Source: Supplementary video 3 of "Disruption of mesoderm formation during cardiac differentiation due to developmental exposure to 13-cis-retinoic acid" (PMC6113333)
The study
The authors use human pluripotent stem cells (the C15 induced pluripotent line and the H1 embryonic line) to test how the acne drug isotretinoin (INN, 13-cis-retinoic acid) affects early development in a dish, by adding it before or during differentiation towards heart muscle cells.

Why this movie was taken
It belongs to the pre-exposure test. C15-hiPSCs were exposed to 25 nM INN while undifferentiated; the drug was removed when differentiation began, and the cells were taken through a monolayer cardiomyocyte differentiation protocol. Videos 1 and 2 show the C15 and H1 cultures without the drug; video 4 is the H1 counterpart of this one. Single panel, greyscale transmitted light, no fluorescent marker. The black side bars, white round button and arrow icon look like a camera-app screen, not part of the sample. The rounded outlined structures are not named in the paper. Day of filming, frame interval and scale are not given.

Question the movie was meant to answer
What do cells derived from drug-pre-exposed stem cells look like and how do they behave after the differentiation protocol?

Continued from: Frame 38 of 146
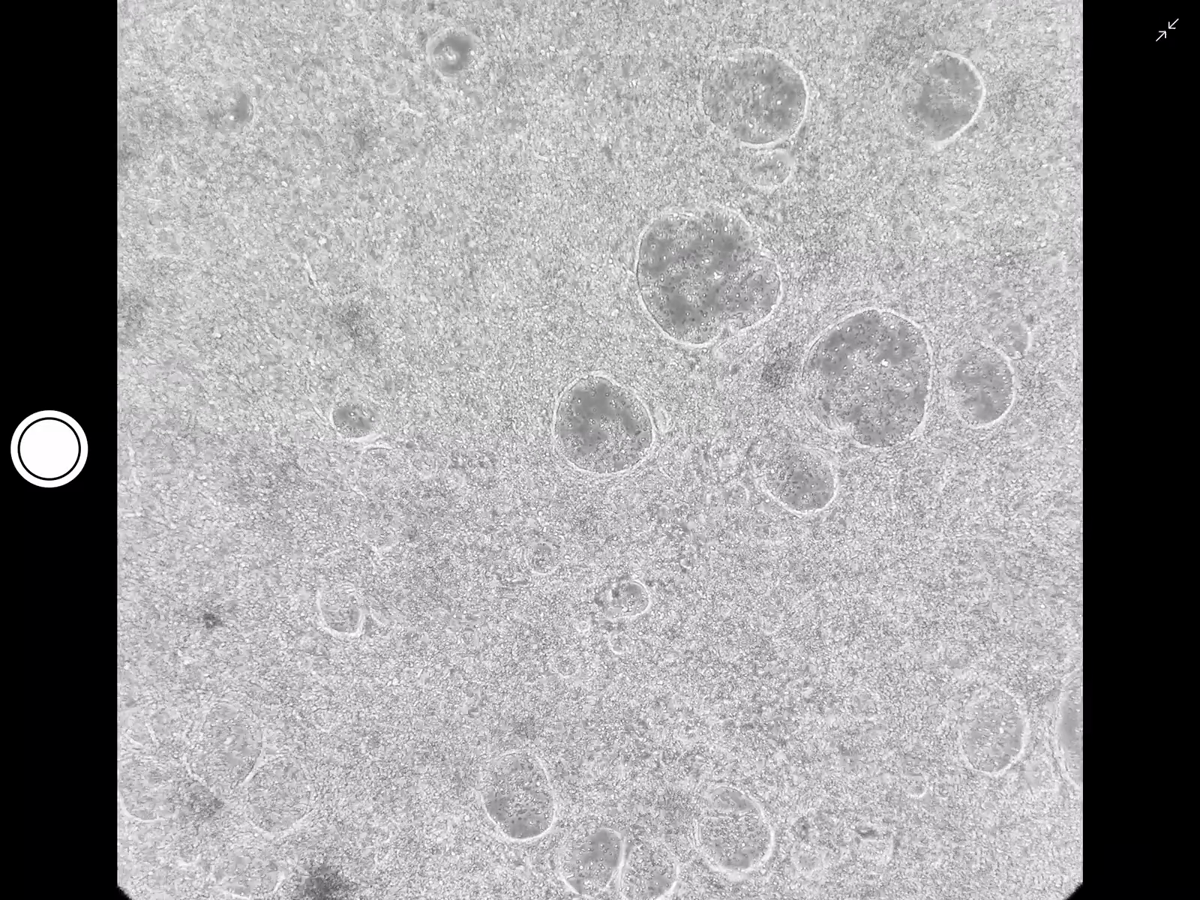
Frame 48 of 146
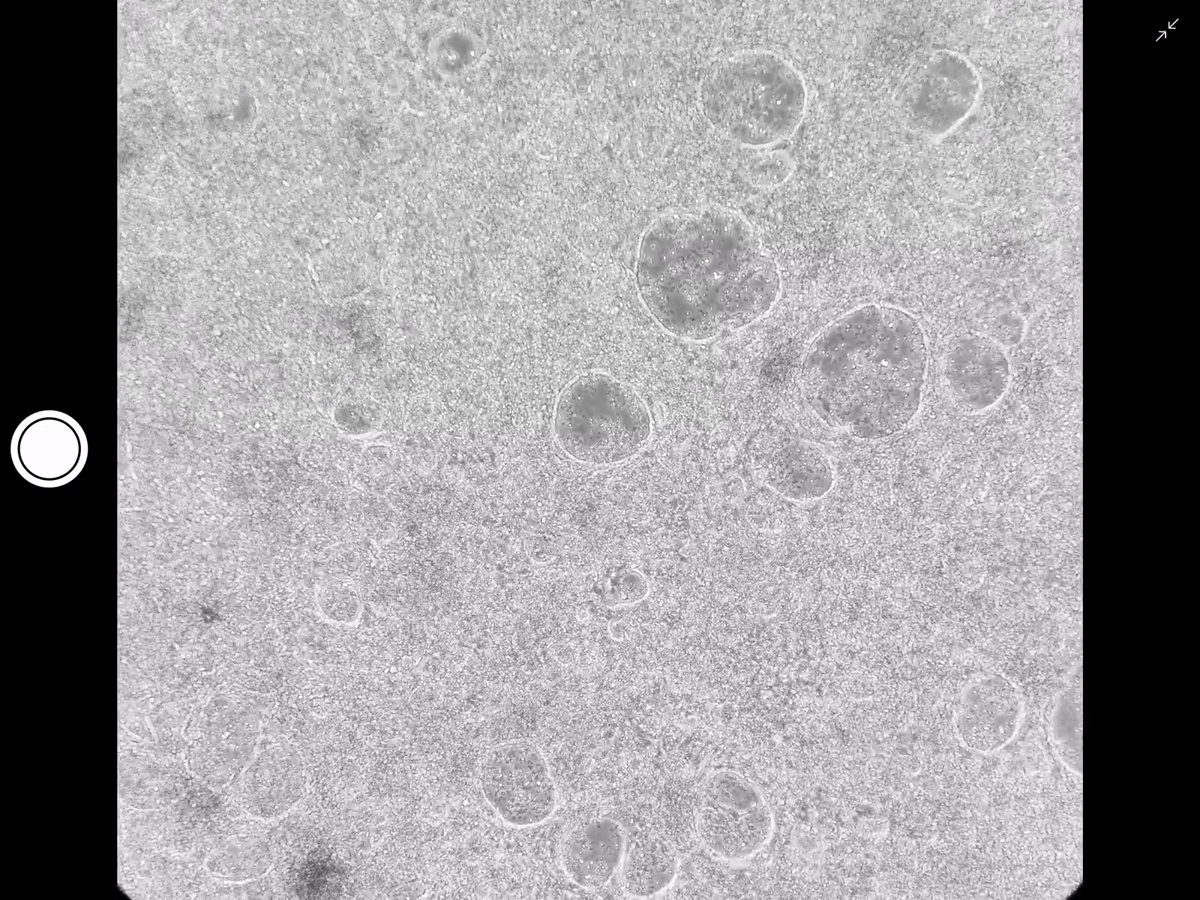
The sheet reverses once more, so the tissue is repeating its cycle, which is the best evidence so far that it beats. It first finishes the outward stroke, pauses, then returns fairly steadily toward the large lobed compartment. The far end travels furthest over the interval; tissue beyond the lobed compartment goes out and comes back, so it only appears still when start and finish are compared. While it lags, the culture between is compressed again, and the lobed, large round and small neighbouring compartments shorten as their far walls advance more than their near ones.

A full cycle takes about twenty frames, with a shorter outward stroke and a longer return. Spontaneously firing cardiomyocytes linked by gap junctions could set such a rhythm, each calcium rise triggering shortening and its removal allowing relaxation. If so, isotretinoin pre-exposure did not abolish contractile differentiation, although amount and quality remain untested. Granules inside the compartments have stayed in place throughout, so the rhythm belongs to the tissue and not to rocking of the sample or camera.

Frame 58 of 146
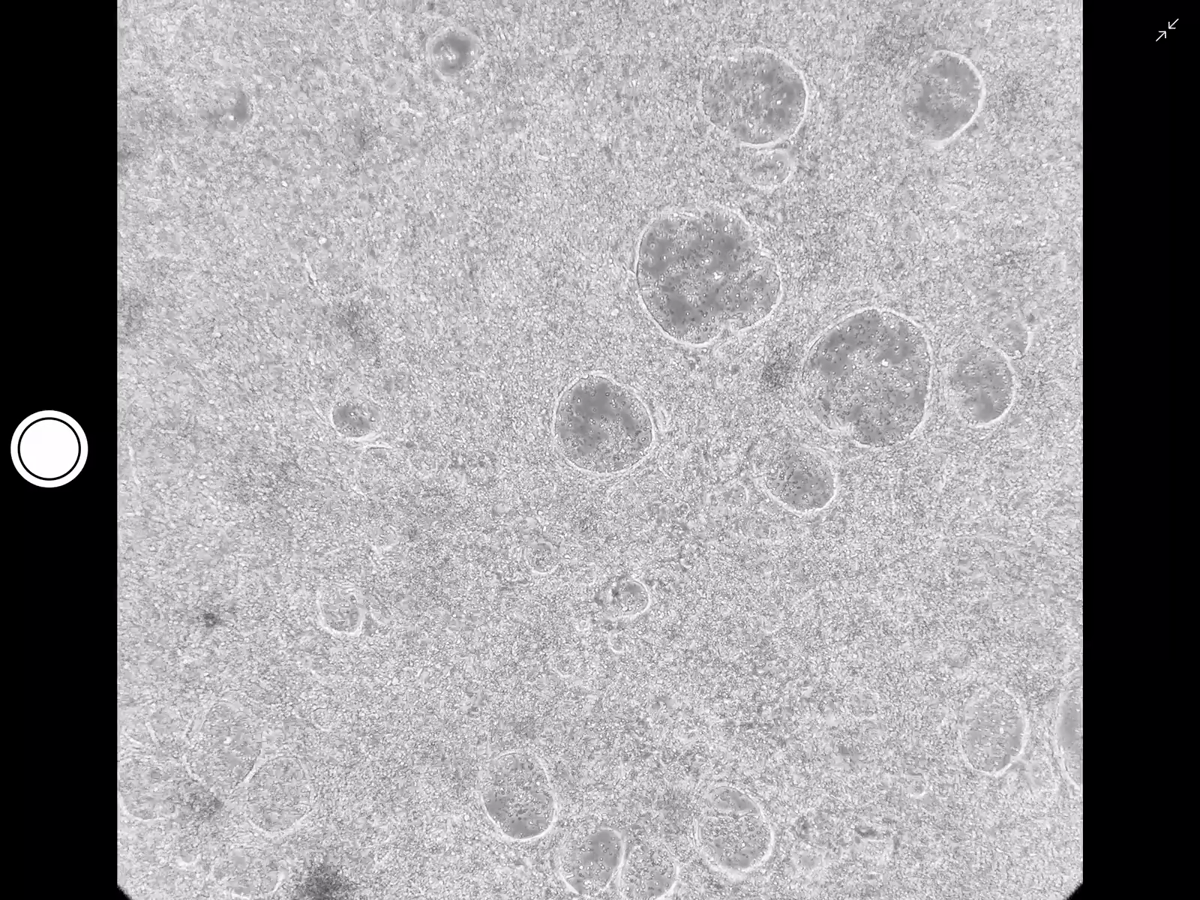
The sheet finishes its return, pauses near the turn and begins its third outward stroke, so the alternation now looks like a repeating beat. The far end turns first and moves away from the large lobed compartment, slowly and then much faster. Tissue beyond the lobed compartment is not anchored: it carries on with the return for two or three more frames, then turns and follows, ending the interval close to where it began it. The far end therefore gains most ground overall, and the lobed, large round and far-end compartments lengthen again as the tissue stretches between leading and lagging regions.

The hesitant start and fast finish also marked the earlier outward strokes, whereas the returns are slower and steadier. If cardiomyocytes drive the cycle, this may be the active stroke, with sarcomeres shortening first toward the far end and pulling the rest of the sheet after them. That remains a guess, because no sarcomere or calcium signal is visible. The compartments' walls recover from each squeeze, and the granules inside still do not move.

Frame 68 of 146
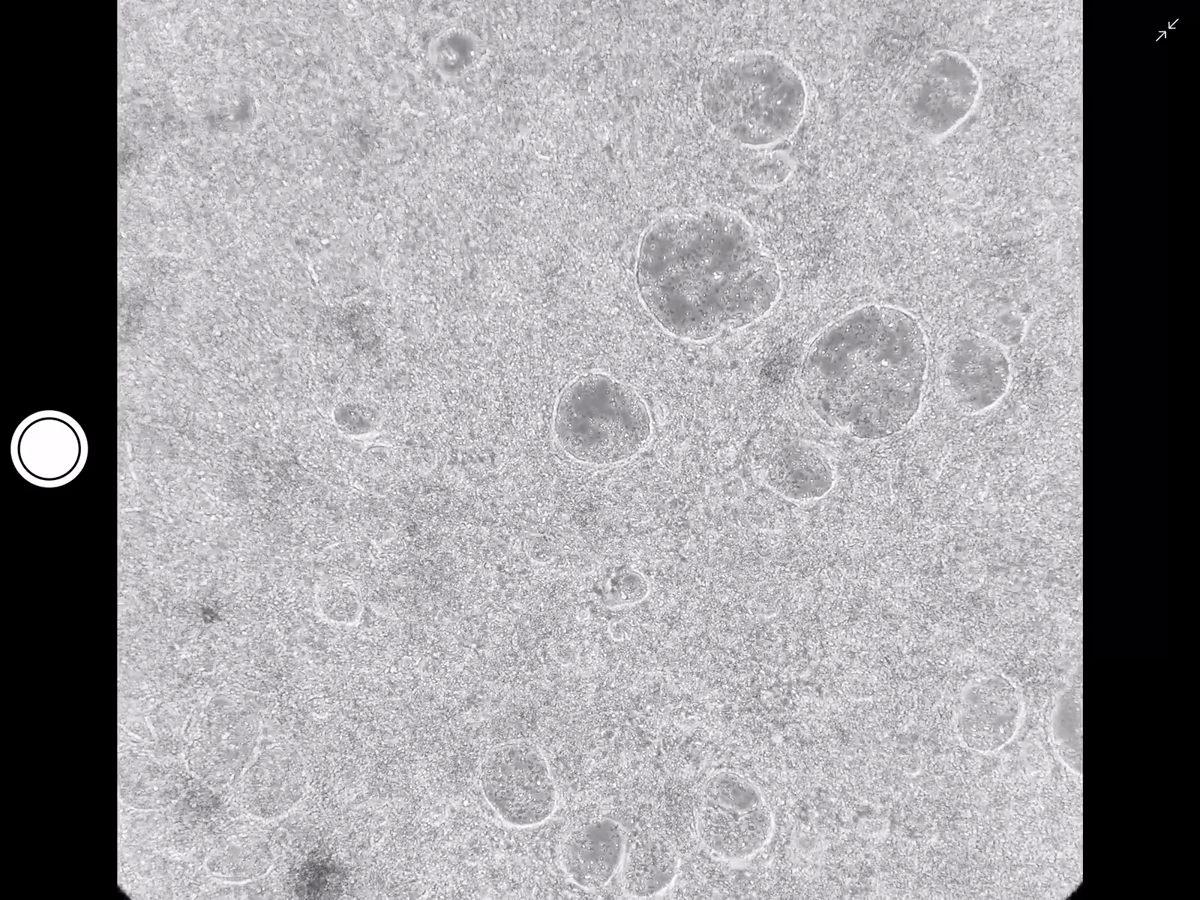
The sheet completes its stretch, pauses briefly and starts another return, so the same squeeze comes round again and strengthens the case for a repeating beat. The far end turns after the first frame or two and then moves steadily back toward the large lobed compartment. Tissue beyond the lobed compartment is still moving out at that moment and turns two or three frames later, so it ends the interval nearly where it started. That lag compresses the sheet between, and the lobed, large round, middle round and small neighbouring compartments all shorten with intact walls.

The flank beside the large round compartment also shifts slightly inward, because the stroke there runs obliquely. The last frames of the outward stroke are again faster than the return that follows, so my guess that the outward stroke is the active one still stands, with the return as slower relaxation.

Returns have begun roughly every twenty frames, as expected of a regular pacemaker, though rhythm alone does not identify the cells.

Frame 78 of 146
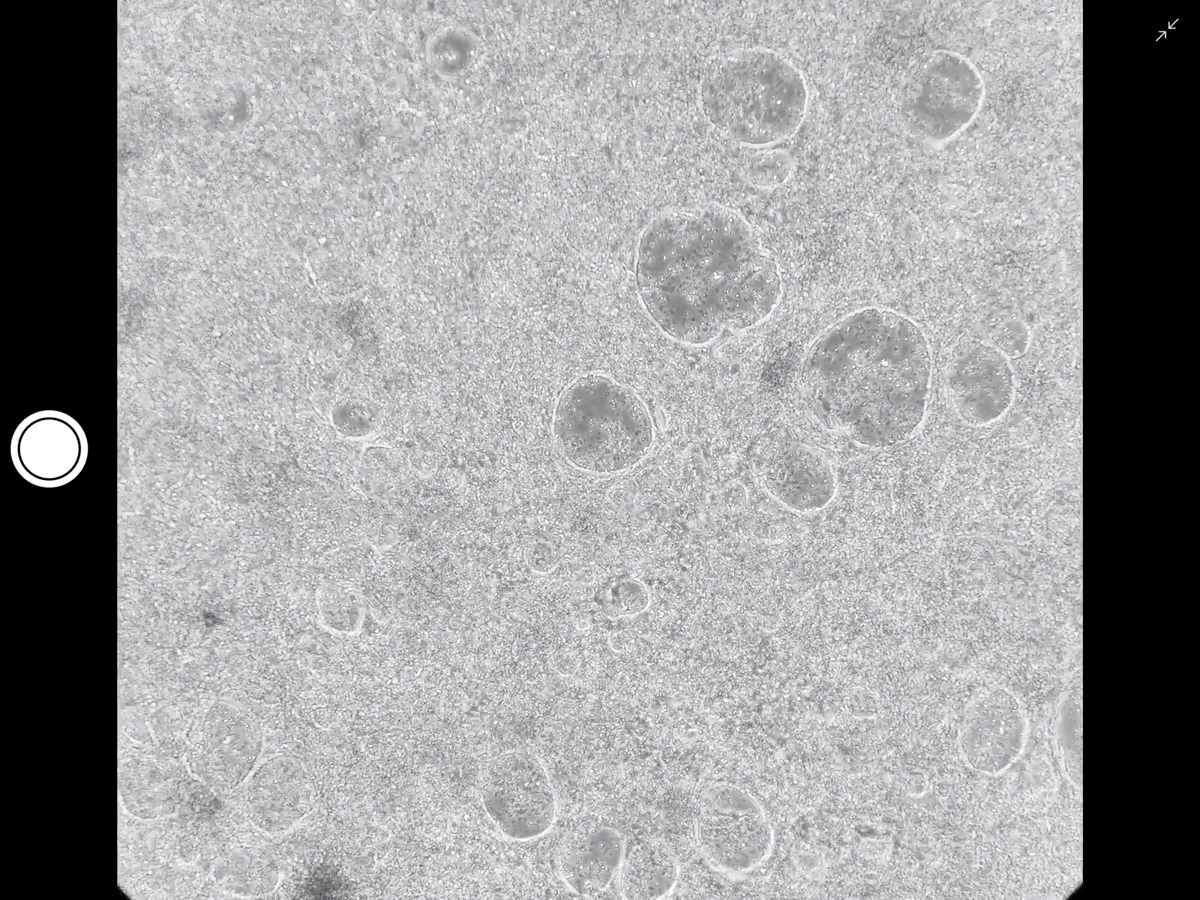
The sheet finishes its return, nearly stops, then moves outward again, so the tissue repeats not only the reversal but also its speed profile. The far end stops first and heads away from the large lobed compartment, slowly and then faster. Tissue beyond the lobed compartment continues the return a few frames longer before it follows, and so has gained almost nothing by the end of the interval. The lobed, large round, small neighbouring and far-end compartments lengthen as the sheet is stretched between the leading and the lagging region.

The flank beside the large round compartment moves slightly outward, reversing its earlier shift, so its oblique stroke also repeats.

A recurring pause and acceleration would fit coupled cardiomyocytes paced together. The outward stroke is again quicker than the return, which fits active shortening, although elastic recoil could look alike. Outward strokes still start about every twenty frames.

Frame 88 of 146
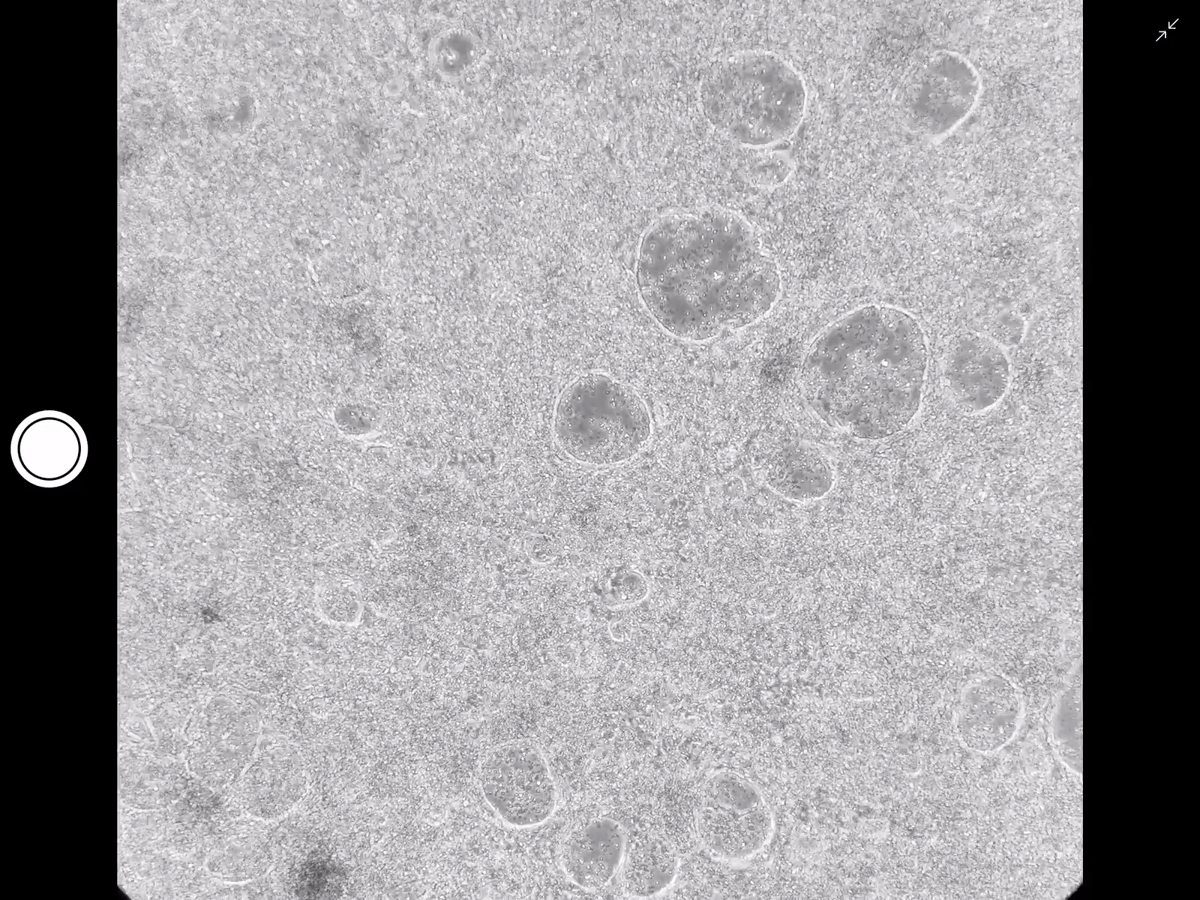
The sheet finishes its outward stroke within the first few frames, pauses briefly and then steadily draws back, again about twenty frames after the last return began. The far end turns first and, with the middle, gains most ground toward the large lobed compartment. Tissue beyond the lobed compartment ends slightly nearer to it, but chiefly because it was still finishing the outward stroke while the far end had already turned. The two sides therefore close on the lobed compartment for a few frames through delay; this need not mean that cells pull in from both sides.

The lobed, middle round and small neighbouring compartments shorten while this lag lasts, with their walls intact. The flank beside the large round compartment again shifts inward along its oblique path, and the opposite flank shows no consistent inward movement.

The repeated order, far end before the region beyond, is what a beat passing through coupled cardiomyocytes could produce. The granules in the compartments remain fixed, so this is real deformation rather than tilt or a change of magnification. Cell identity remains unmarked.

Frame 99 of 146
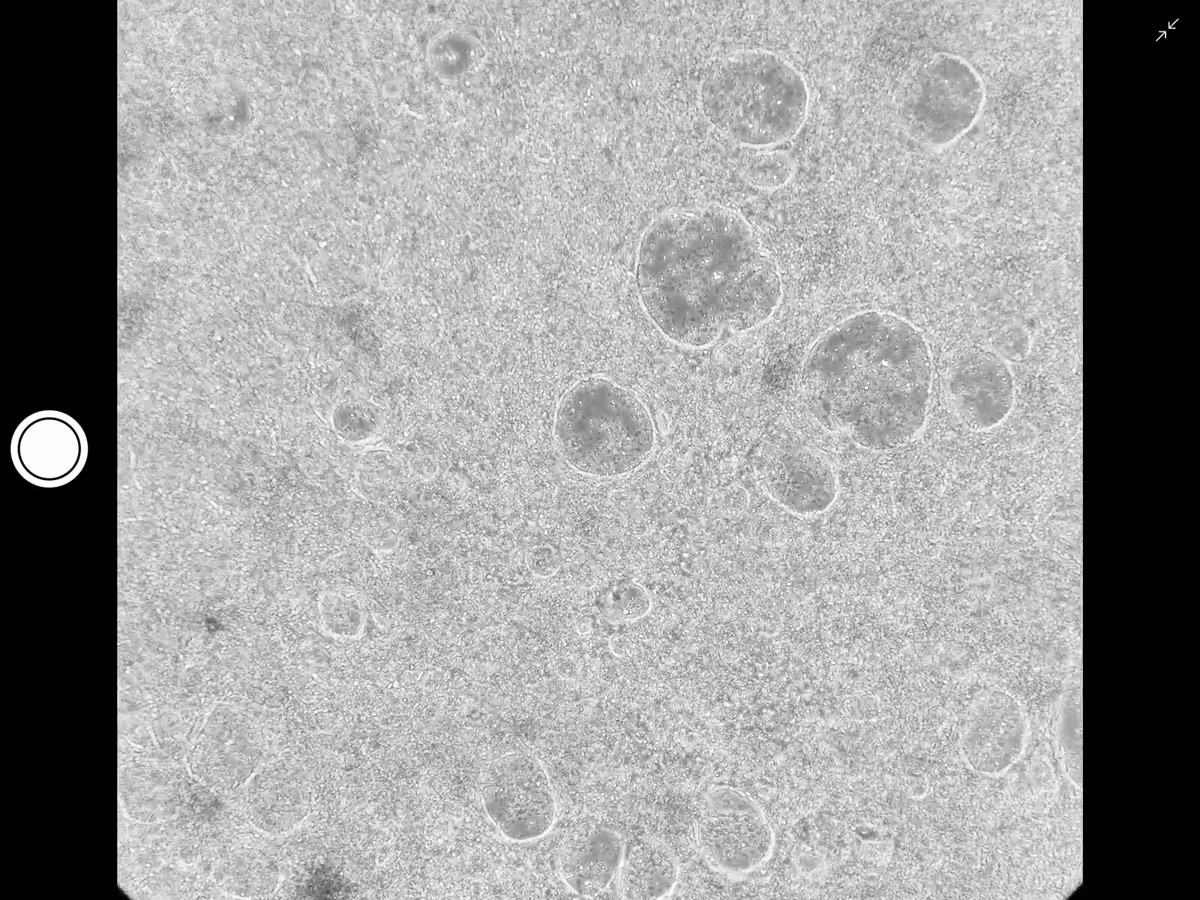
The tissue finishes its return, hesitates and moves outward again, the fifth such stroke, about twenty frames after the last, as expected if one pacemaker keeps driving coupled cells. The far end stops and turns first, then gains speed away from the lobed compartment. Tissue beyond the lobed compartment turns some three frames later and ends slightly further from it, so the lobed compartment is drawn out at both ends. That two-sided lengthening comes from the lag between its ends. The large round, middle round and small neighbouring compartments lengthen too.

The pause after the return looks longer than the one at full stretch. In cardiac tissue, cells normally wait between beats in the relaxed state, so the returned position may be rest and the quick outward stroke the active one, with cells toward the far end shortening first and pulling the sheet after them. Without a calcium or sarcomere marker, the active stroke remains unproven.

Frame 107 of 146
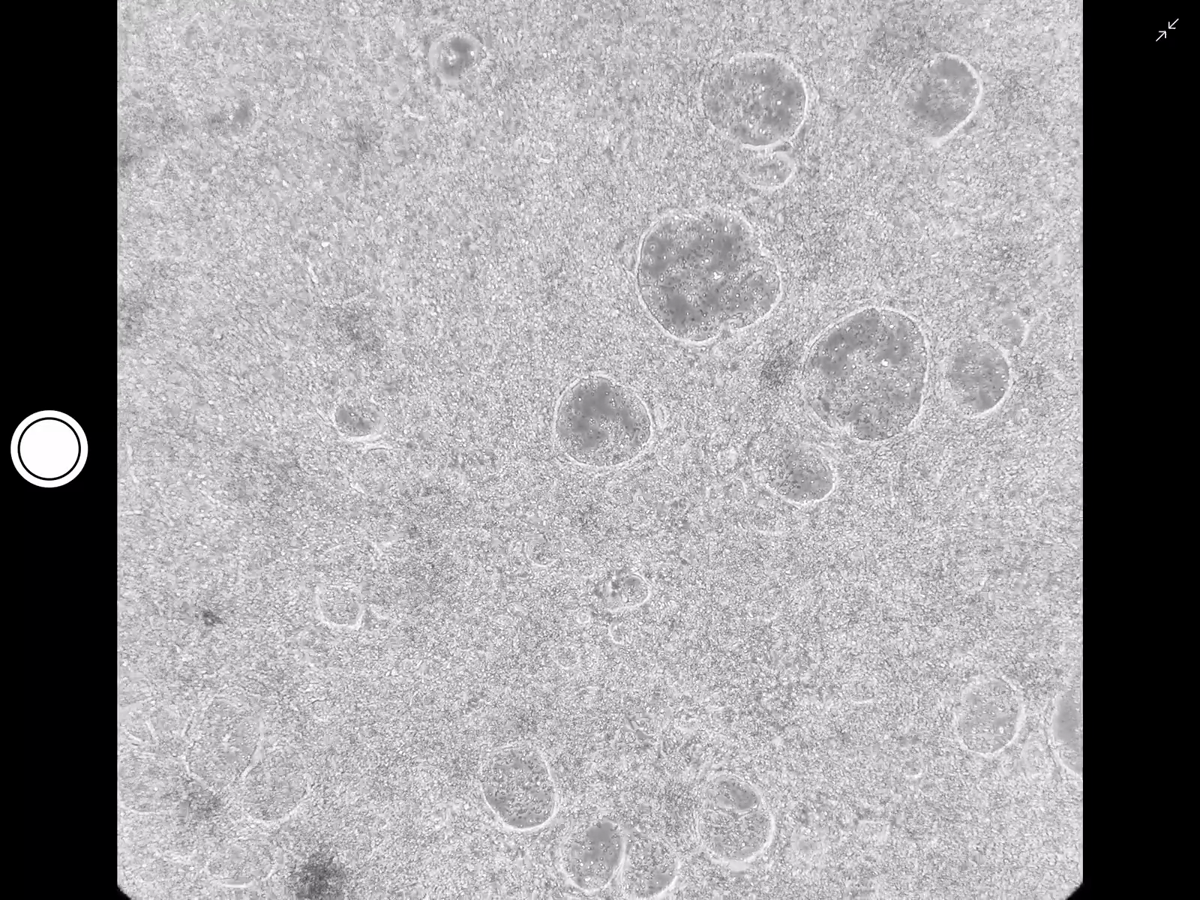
The tissue begins another return, about twenty frames after the last, as expected of cells driven by one regular pacemaker. The outward stroke ends at the far end within the first frame or two, the sheet nearly stops, and the middle and far end then move back steadily toward the large lobed compartment. Compartments beyond it are still coming outward for two or three more frames, so for a time they approach the lobed compartment from the other side and it shortens at both ends. This closing reflects the late arrival of the beat there, so it is not evidence of a contractile centre. The large round, middle round and small neighbouring compartments shorten too, mainly at their far walls.

The flank beside the large round compartment moves inward along its oblique path, while the opposite flank moves unevenly, part of it slightly away.

The pause at full stretch is brief but visible, so the difference in dwell between the two turns is modest support for the outward stroke being active.

